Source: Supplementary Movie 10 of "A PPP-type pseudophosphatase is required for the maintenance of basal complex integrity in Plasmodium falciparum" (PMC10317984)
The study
The authors study PfPPP8, a protein of the basal complex, the ring-shaped structure at the leading edge of each forming daughter cell (merozoite) while a blood-stage parasite (schizont) divides into many daughters inside a red blood cell (segmentation). They tag basal complex proteins and image them in fixed and live parasites.

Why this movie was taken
To follow two basal complex proteins in the same live parasite, using a different pair of fluorophores from an earlier line. The line is PfCINCH-mScarlet; PfPPP8-mNeonGreen in the 3D7 strain, with no knockdown. It shows a more mature schizont, about 46 h after invasion when imaging starts. Three panels: left, merge; middle, magenta; right, green. Magenta should be PfCINCH and green PfPPP8 (the supplementary text calls both magenta, apparently an error). It is a 3D rendering of confocal time-lapse stacks, taken every 20 min. The scale bar and clock are too small to read reliably.

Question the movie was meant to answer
How do the arrangement and brightness of each protein behave over time in a late-stage schizont, and do the two proteins behave alike?

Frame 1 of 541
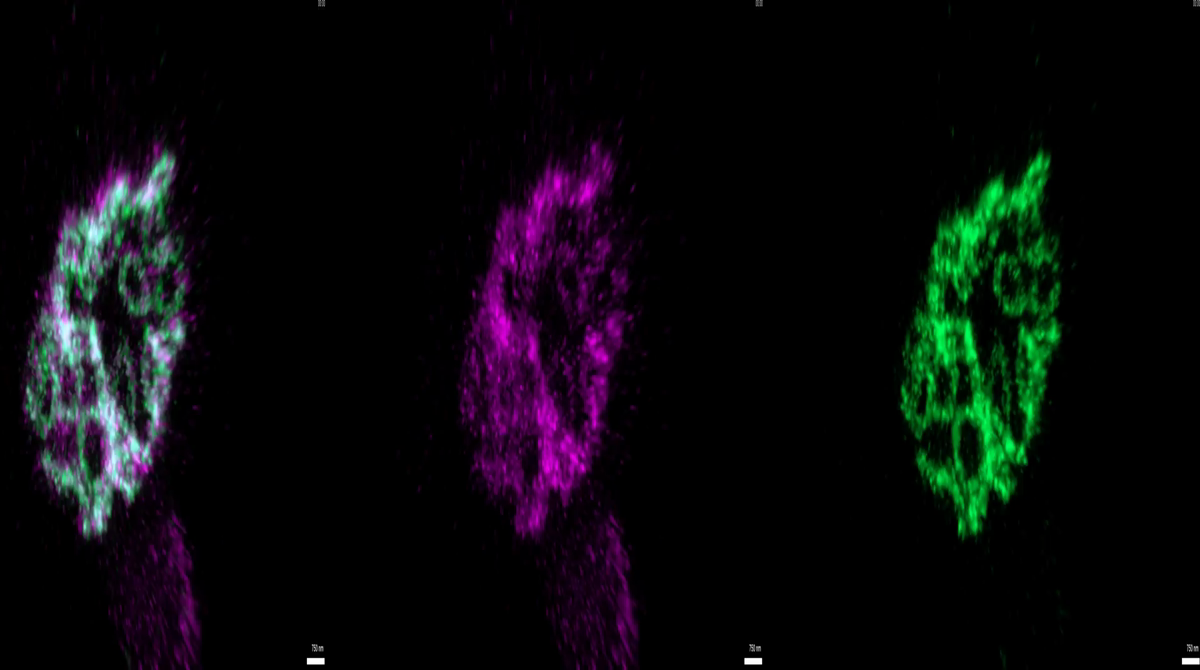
This schizont is partway through segmentation, the step in which one multinucleate parasite is cut into many merozoites inside a red blood cell. From other work, each forming merozoite carries a basal complex at the leading edge of its inner membrane complex. The ring starts small near the apical end, widens until about 46 h after invasion, then narrows and ends up at the basal end of the released merozoite (PMC11175456). PfCINCH and PfPPP8 both belong to this ring, so following them together tests whether they stay in one structure and gain or lose signal in step.

The rings already look well expanded: PfPPP8 outlines many wide, dark-centred loops packed edge to edge, some sharing borders so closely that they form a mesh. This fits daughters growing side by side well after ring formation, with final contraction probably still ahead, though one time point cannot give direction. PfCINCH overlaps much of this network, strongly along the thick borders, but its loops are grainier and less distinct, which may reflect weaker signal rather than a different arrangement. The loops' and schizont's elongation is probably largely a stretched display, because even the finest grain is drawn out about twofold the same way. The PfCINCH-channel haze beyond the schizont lacks PfPPP8 and is probably not basal complex.

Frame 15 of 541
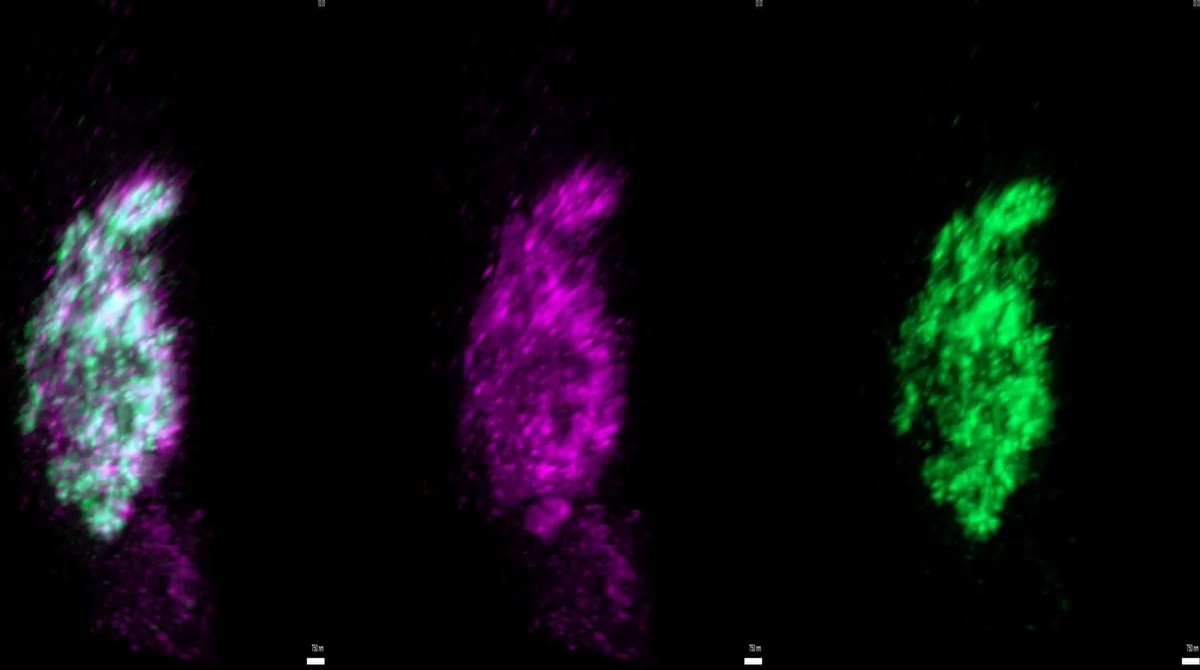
The schizont shows no clear biological change. The view turns smoothly from face-on toward the side, so its basal complexes now overlap in depth. The wide, open PfPPP8 loops foreshorten and slide across one another, and the mesh becomes a crowded, granular mass filling nearly the same outline, with PfCINCH crowding in alongside. The dark loop centres are therefore covered by rings at other depths, which is not evidence of ring narrowing.

At the schizont's upper end, a thin wall broadens as it turns toward us into a compact, thick-walled body with a dimmer centre in PfPPP8. It may be one daughter's open basal complex, or a few adjoining ones, coming round to face us.

Both proteins look stronger than at the start, but overlapping walls would raise their signal in this way without any gain of protein. Their strongest signals still coincide. PfCINCH also has more diffuse signal between the bright structures, which may be rings blurred along the optical axis or non-ring protein.

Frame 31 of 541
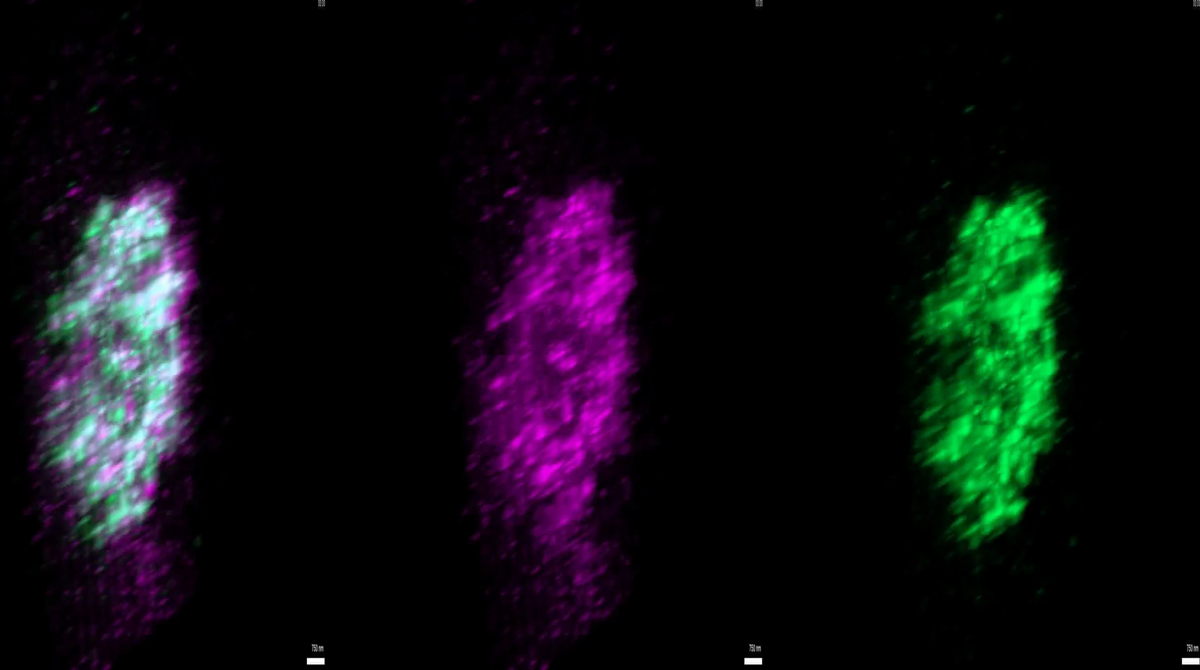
The schizont shows no clear biological change here either; the view keeps turning smoothly toward the side, and its basal complexes stay in the same dense network. PfPPP8 and PfCINCH now appear drawn out into parallel, slanted bands. Specks outside the parasite slant the same way, so the bands are largely blur along the optical axis and do not show rings lining up. The brightest stretches of both proteins still coincide along one flank, as expected if they sit on the same structures.

On the opposite flank, PfPPP8 thins midway along the schizont while grainy PfCINCH remains. This may be a real local difference, or PfCINCH background exposed as ring walls swing away. PfCINCH also fringes the bright flank slightly beyond PfPPP8, probably an offset between the channels in depth.

Near the centre, PfCINCH marks a small ring-like cluster, with less distinct PfPPP8; at this blur it does not establish a contracted ring. The compact body at the upper end stays recognisable as a rounded patch with a dimmer centre, which fits an open basal complex.

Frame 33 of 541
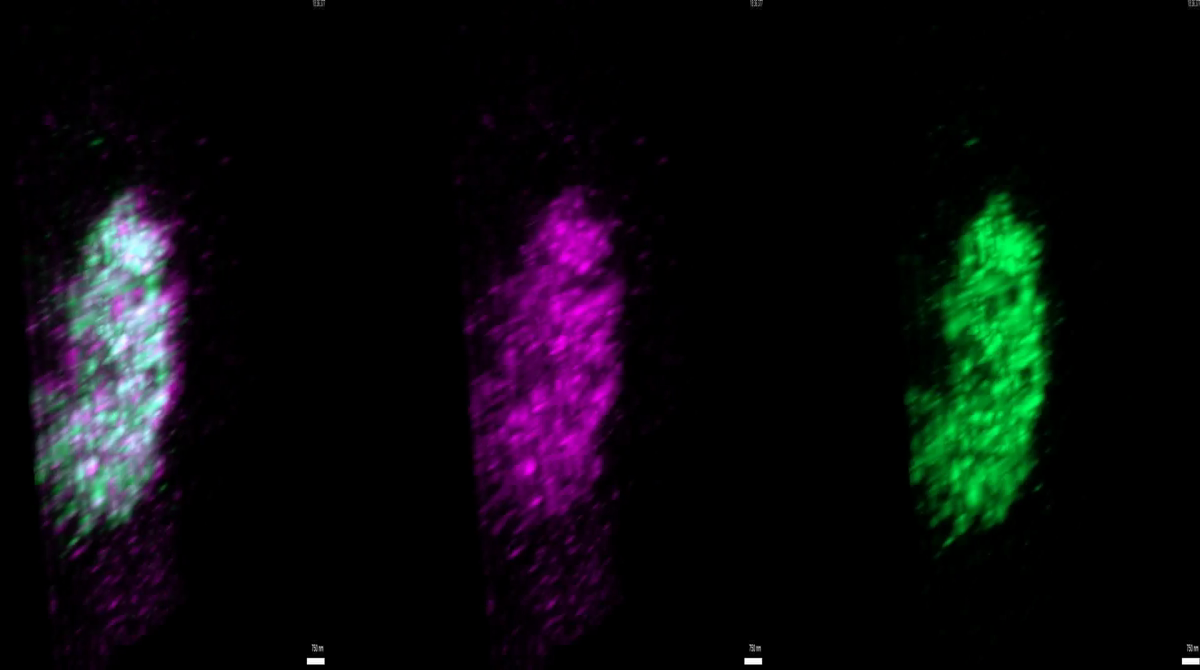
The schizont has reached a new time point, probably 20 min later, and its basal complexes have regrouped without dispersing. The pattern changes in one step and then continues its slow turn, so this gives no rate of ring movement. PfPPP8 keeps nearly its former brightness over a field only slightly shorter, and the two proteins still largely coincide, both concentrating in a compact cluster near the upper end.

The rounded upper body and PfCINCH's small central ring cannot be found in the new pattern. Daughters shifting, or the whole schizont turning in its red blood cell between stacks, could each explain this. Smaller rings are possible but not shown, because this near-side view resolves no openings and no single ring can be matched across the step.

The gap in PfPPP8 along one flank persists with a changed shape, and grainy PfCINCH still fills it. That favours a real local difference or PfCINCH background over a momentary fluctuation.

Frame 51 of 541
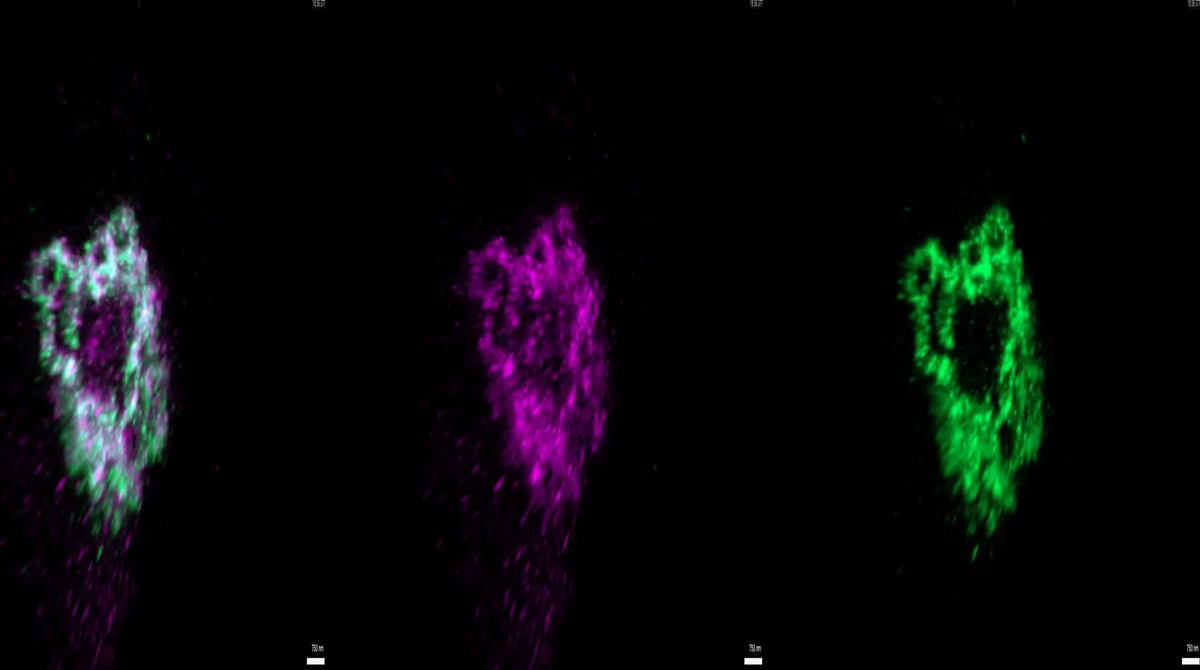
The schizont shows no clear biological change within this interval. A turning view now looks through its basal complexes from a better angle, since an outlying PfPPP8 speck drifts steadily sideways while the upper and lower flanks shift in opposite directions. The crowded grain of the last view was therefore largely rings overlapping along the blurred optical axis.

Seen this way, the daughters still carry open basal complexes: small PfPPP8 rings cluster at the upper end and a long, beaded loop runs along one flank. PfCINCH follows the same outlines, less sharply, so both proteins share these structures. This argues against complete ring closure.

The rings surround a large hollow lacking PfPPP8, perhaps residual cytoplasm and food vacuole, or the open lumen of a wide ring. Faint PfCINCH-channel grain inside it may be non-ring protein or background. Neither protein's gain or loss can be judged here.

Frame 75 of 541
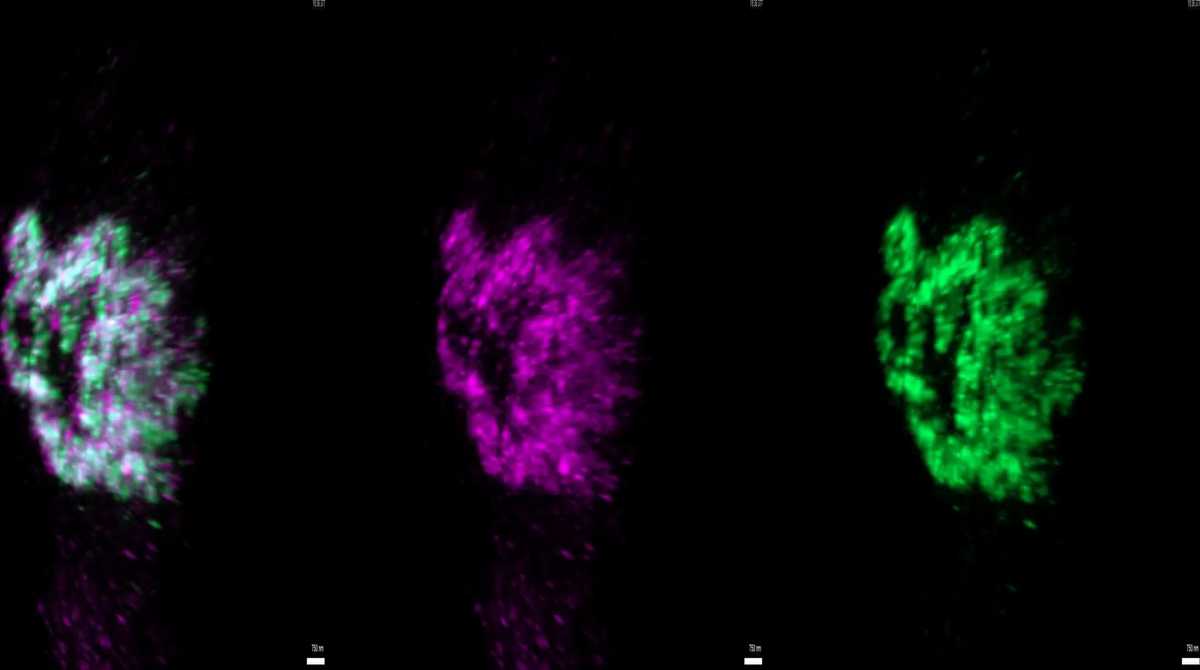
The schizont shows no clear biological change. The view keeps turning, and the same basal complexes are recognisable as they swing round. Midway through the turn, several open loops are seen linked wall to wall around the hollow, and a narrow one, strongest in PfPPP8, comes into view inside its lower border. The daughters therefore still appear to have open rings, arranged around a shared space that probably holds residual cytoplasm and the food vacuole.

PfCINCH traces the same ring walls as PfPPP8. The PfCINCH grain I placed inside the hollow slides toward one flank and leaves it nearly empty, so it was probably signal at another depth, not protein filling that space.

The dense mass fanning out on that flank is probably more rings, smeared along the optical axis. Its PfPPP8-rich outer edge and small PfCINCH-rich spot persist, but could reflect slight channel offset as much as different protein amounts. The later loss of sharpness is not evidence of ring closure.

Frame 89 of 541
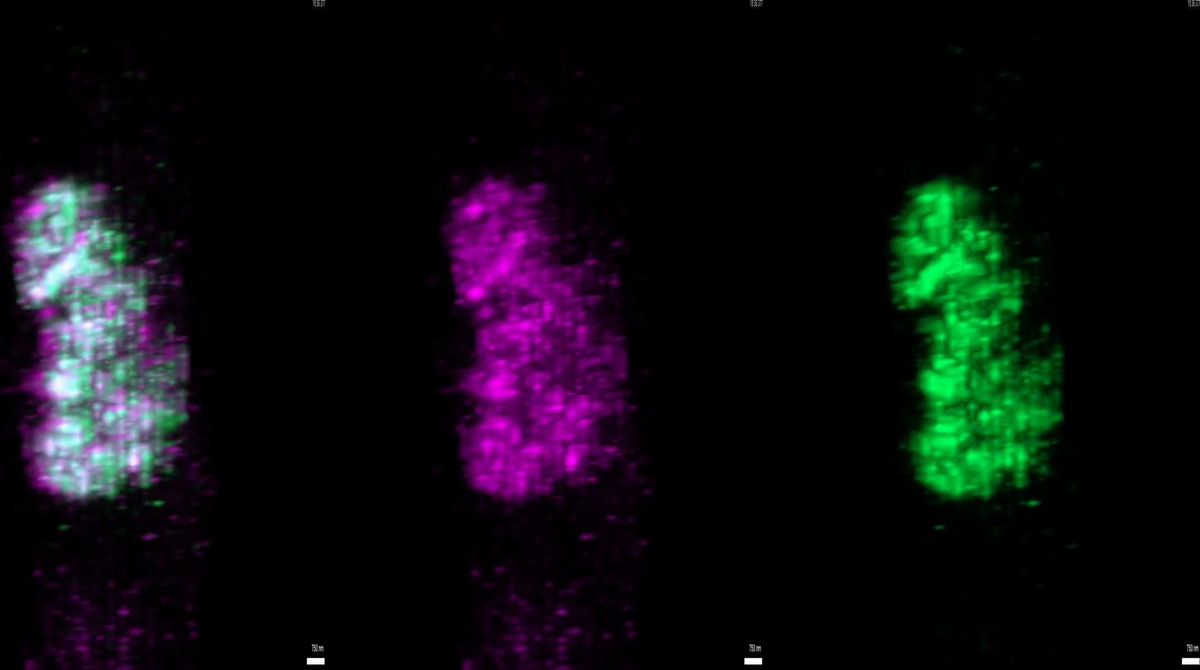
The schizont shows no clear biological change; the view is turning toward its side, and the same basal complexes swing round together. The central hollow disappears as ring walls at other depths slide across it, while the loop at the upper end, the thick oblique wall below it and a bright patch on the near flank all persist. The hollow's loss is therefore overlap, not rings closing or the shared space filling.

The upper loop, a thin sliver before, broadens as it turns to face us and keeps a dimmer centre in PfPPP8, so this basal complex is probably still open. PfCINCH covers the same loop less distinctly, and both proteins are strong in the oblique wall, probably a ring or adjoining rings seen obliquely.

PfCINCH now fringes the near flank beyond PfPPP8, opposite the fan's earlier PfPPP8-rich edge. That favours channel offset over different protein amounts, though some PfCINCH also shows on the far side.

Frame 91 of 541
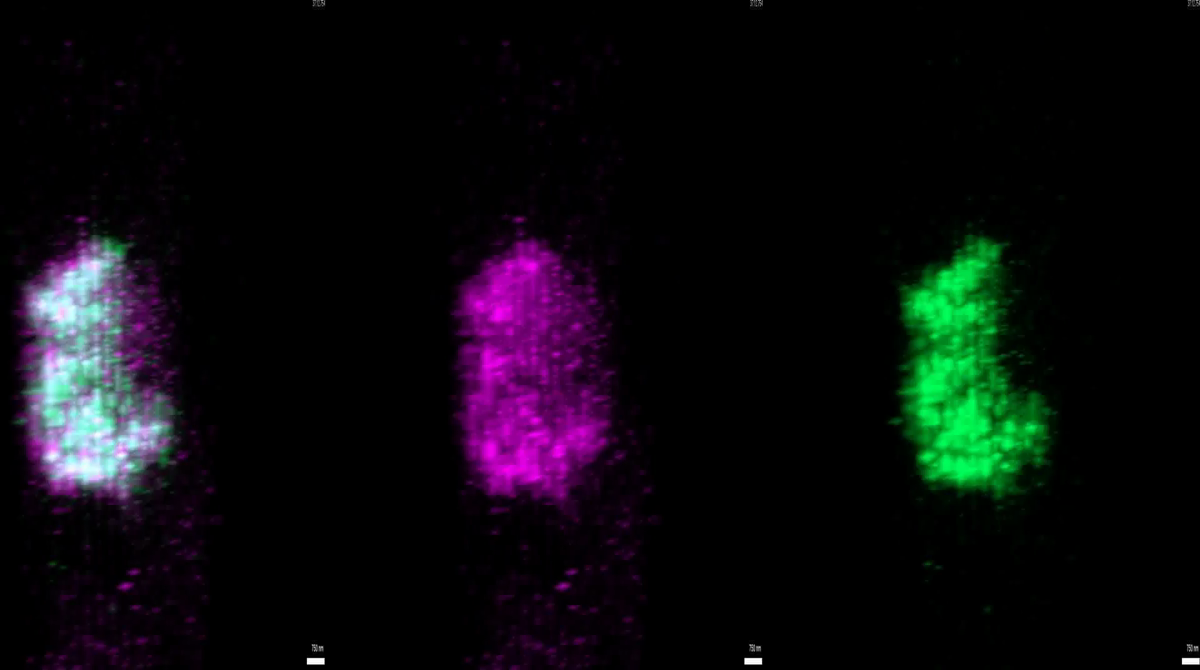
The schizont has probably moved to a new time point, and its basal complexes have regrouped. The earlier views turned smoothly, but here the whole pattern changes in one step while the background haze keeps nearly the same column shape, so a jump in viewing angle is less likely. The field of rings is now clearly shorter, mainly because its upper end has drawn in, and the recognisable upper loop and oblique wall are gone.

PfPPP8 is packed along the near flank and lower end, with no clear open rings. Daughters pulling closer or rings narrowing late in segmentation would fit, but so would the whole schizont turning or shifting in its red blood cell between stacks. Contraction is therefore possible, not shown.

The proteins still coincide in the dense mass and neither is clearly lost. PfCINCH alone spreads, grainy and diffuse, over the upper far flank that PfPPP8 leaves nearly empty. That could be PfCINCH outside rings or channel background, and it is too broad to be channel offset alone.

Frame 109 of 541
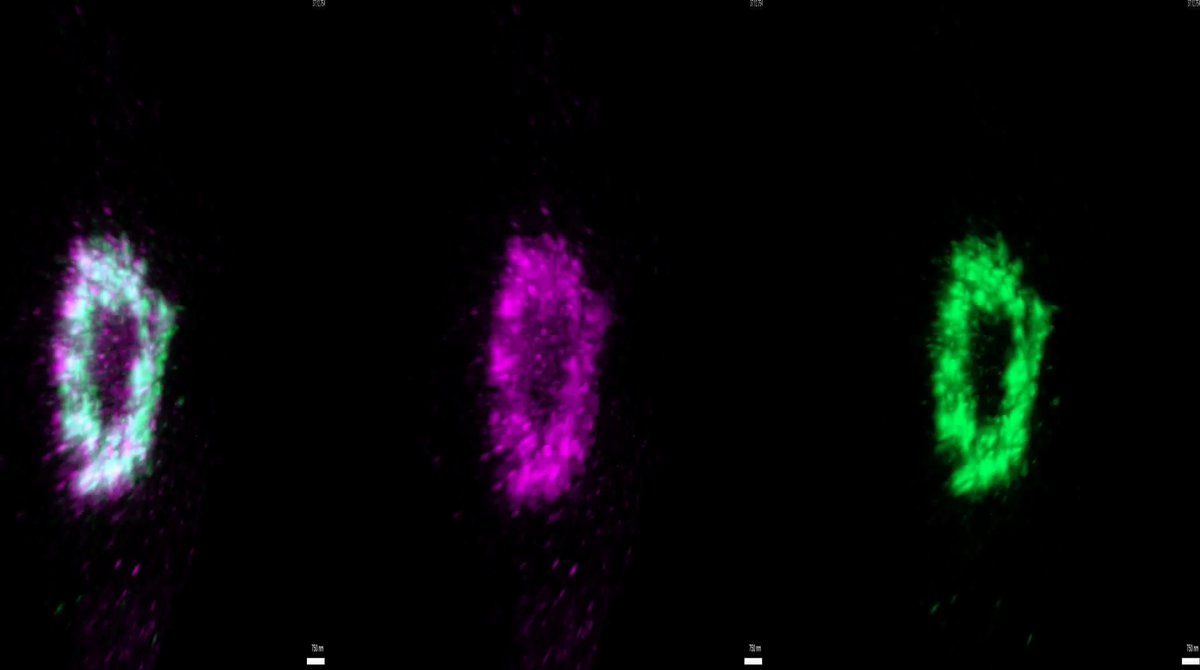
The schizont shows no clear biological change within this interval. Its basal complexes turn smoothly into a new view, and the mass that looked solid at frame 91 proves to be a shell of rings around a hollow. The hollow opens steadily as near and far walls separate, so the crowding I read there as possible contraction was largely a side view. The daughters apparently still surround a shared space, probably residual cytoplasm and food vacuole.

Wide single loops are harder to pick out in this thick, grainy wall than in the earlier face-on views. Narrower rings would fit, but so would overlap, and a slit along one flank may be an open ring seen obliquely.

PfCINCH follows the same wall as PfPPP8, each fringing an opposite flank, as channel offset would produce. PfCINCH grain also remains in the hollow, where PfPPP8 is nearly absent, and it looks denser than the outside haze. It may be non-ring protein, vacuole autofluorescence or blur from the walls.

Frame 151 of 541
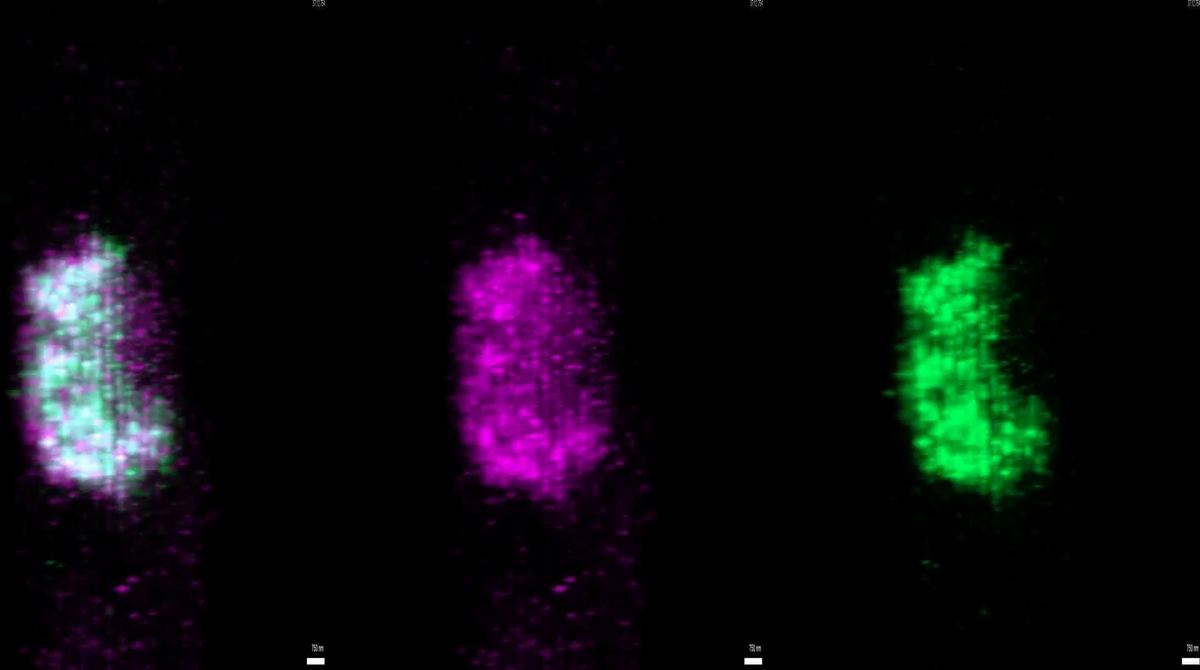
The schizont shows no clear biological change. The view swings face-on to its basal complexes and then back toward the side, ending close to the frame 91 arrangement, so the hollow's opening and closing is a matter of viewing angle.

At the best angle, midway through, the thick wall resolves into thin, linked strands around the hollow. A narrow open loop sits inside its lower border, a wider one lies along one flank, and a forked strand projects from the other. Many daughters therefore probably still have open rings, which weakens my suggestion at frame 109 that narrower rings thickened the wall. Complete contraction of all rings looks unlikely at this time point.

PfCINCH follows these strands with PfPPP8. Its extra grain occupies only part of the hollow face-on, and from the side it again fills the upper far flank that PfPPP8 leaves nearly empty. These may be one diffuse pool seen from two directions, perhaps non-ring PfCINCH or food vacuole autofluorescence, though optical blur could contribute.

